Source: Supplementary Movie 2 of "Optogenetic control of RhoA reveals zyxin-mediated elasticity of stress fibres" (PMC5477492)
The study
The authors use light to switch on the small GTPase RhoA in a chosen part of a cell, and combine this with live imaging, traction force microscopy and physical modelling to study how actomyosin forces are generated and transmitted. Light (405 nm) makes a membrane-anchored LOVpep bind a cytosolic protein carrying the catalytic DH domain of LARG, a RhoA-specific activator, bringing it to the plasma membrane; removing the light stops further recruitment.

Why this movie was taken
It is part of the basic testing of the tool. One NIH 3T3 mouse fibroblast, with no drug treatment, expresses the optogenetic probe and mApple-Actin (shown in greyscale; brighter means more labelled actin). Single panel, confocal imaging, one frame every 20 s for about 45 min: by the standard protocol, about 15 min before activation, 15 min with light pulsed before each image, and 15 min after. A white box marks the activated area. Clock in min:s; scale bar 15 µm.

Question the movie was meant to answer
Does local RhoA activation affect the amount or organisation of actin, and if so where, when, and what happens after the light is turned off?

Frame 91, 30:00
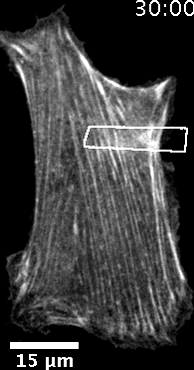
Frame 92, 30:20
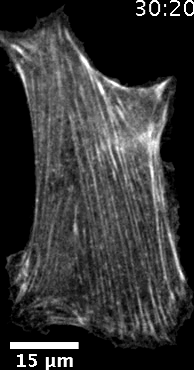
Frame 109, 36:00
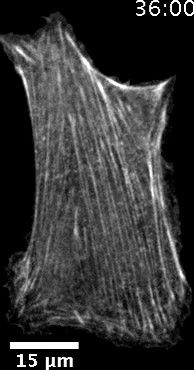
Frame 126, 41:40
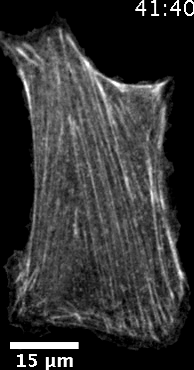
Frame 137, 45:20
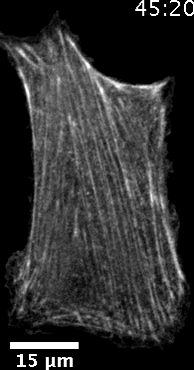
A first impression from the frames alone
After the light goes off, dense actin appears along a rough transverse line well outside the activated zone. Seen: a small patch appears among the central fibres below the former box at about 33:00 and shifts away from it. From about 37:20, thickened ends on neighbouring central fibres and a patch bridging the two strands of the lateral bundle lie at nearly the same level (clearest at 37:20-40:00). The bundle patch lasts to 45:20, while the lit zone has no wedge left. Inference: this could be material carried outward as the strip relaxes and then trapped where crosslinks or adhesions stop it, a new contractile site under redistributed tension, or chance alignment of ordinary remodelling. The background predicts nothing that far outside the box after light-off.

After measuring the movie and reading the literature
Late actin patches: an old node plus recoil
In the one cell filmed, the dense actin about 10 µm from the lit zone is partly an older dense spot that had been pulled toward the zone while the light was on, and the apparent line-up of fibre ends is no better than chance, so a new response at a distance is not shown.

One cell and one light-off event were available, with no never-lit cell and no second actin cell, so cause is untested.

The first reader saw dense actin appear about 10 µm below the lit box after light-off, at nearly one level. The patches exist, 9-12 µm below the box. The two claims that make them interesting, alignment and late appearance, do not hold well.

Alignment: on eight non-overlapping lines, two fibre ends lie at that level after light-off, the same as in an unlit frame, and the clusters are what random rows give. The longer run I first found used overlapping lines.

Timing: the bundle patch is old. The bundle had a thick node from the first frames. Its lower edge moved from row 222 to 204 during light, 4 µm toward the box, then stayed. Early clipping hides its density. At clock 00:00, before any light in this movie, a dense band crossed the cell there and faded within about 7 min as fibres moved off on both sides. An earlier contraction is an inference; Methods mention none for this cell.

The blob among the central fibres did not leave the lit zone: nine of nine back-tracks end 27 px or more outside the box. One bright fibre end was forming by frame 84, before light-off.

Some results go against a simple recoil account. In the first five minutes after light-off, row 205 still moved toward the box, rows 165-175 did not move outward beyond error, and motion converged weakly between them; this also happened before light. Later outward motion is about 0.7 nm/s, clear in two of seven rows, near the paper's about 1 nm/s. Seven of 24 tracks near the patches brightened by over 20%, against two of 24 before light and four of 24 further out, not significant. Compression predicts less than observed at rows 185-195.

No new distal band appears in four of four measured movies, of myosin, alpha-actinin and zyxin.

The paper (PMC5477492) shows this cell in Fig 1e and plots only its lit zone. It reports inward flow, recoil and no distal density change; in review the authors concede they cannot exclude one. What is left as new is a persistent bundle node in one cell. 'Carried by relaxation' is partly right for central fibres; 'trapped lit-zone material' is contradicted, and 'new contractile site' is not supported though not excluded; 'chance alignment' fits best.

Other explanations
Lit-zone material carried outward and trapped (5%): against, 9 of 9 back-tracks begin outside the box and the bundle node moved inward. For, the box band fades while flanks gain.
New contractile site under redistributed tension (10%): for, motion converges weakly near rows 185-195 in the first 5 min after light-off, and 7 of 24 tracks brighten. Against, the same weak convergence occurs before light, it is gone by frames 108-123, brightening does not exceed controls significantly, and 0 of 2 MLC movies show a myosin band there. Needs myosin in the same cell: cannot be run.
Repair or reinforcement at strained sites (10%): for, the paper describes discrete extension sites outside the box. Against, no zyxin or alpha-actinin here, and 0 of 2 such movies show a distal band. Cannot be run on this cell.
Display, saturation or normalisation alone (5%): it accounts for part of the contrast change, not for the patches or the edge track.

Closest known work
PMC5477492 (opened, the source) is nearest: same inward flow and outward recoil along fibres, n=41 puncta from 4 cells. Left as new: only that a dense bundle node persists after light in 1 cell, which is descriptive. PMC3749209 (opened, passages): strained sites on stress fibres recruit paxillin and zyxin and actin recovers; same kind of local actin change, but spontaneous and not timed to light. PMC9911700 (opened, passages): local RhoA contraction by light with elastic return in microtissues; no distal actin patches in the passages read. PMC11118565 and PMC9989885: abstracts only.

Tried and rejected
Transverse alignment: not above chance on non-overlapping lines. Distance-locked rise in mean actin: rows 235-260 rise too. Excess brightening: p 0.14 and 0.49. Compression as full account: short at rows 185-195 and far too high near the box, 1.62 predicted against 1.11 at row 155. Strong outward recoil of all central fibres: not shown, see intervals in a check. Repeat elsewhere: 0 of 4. Cannot be run: never-lit cell, second actin cell, myosin in this cell.

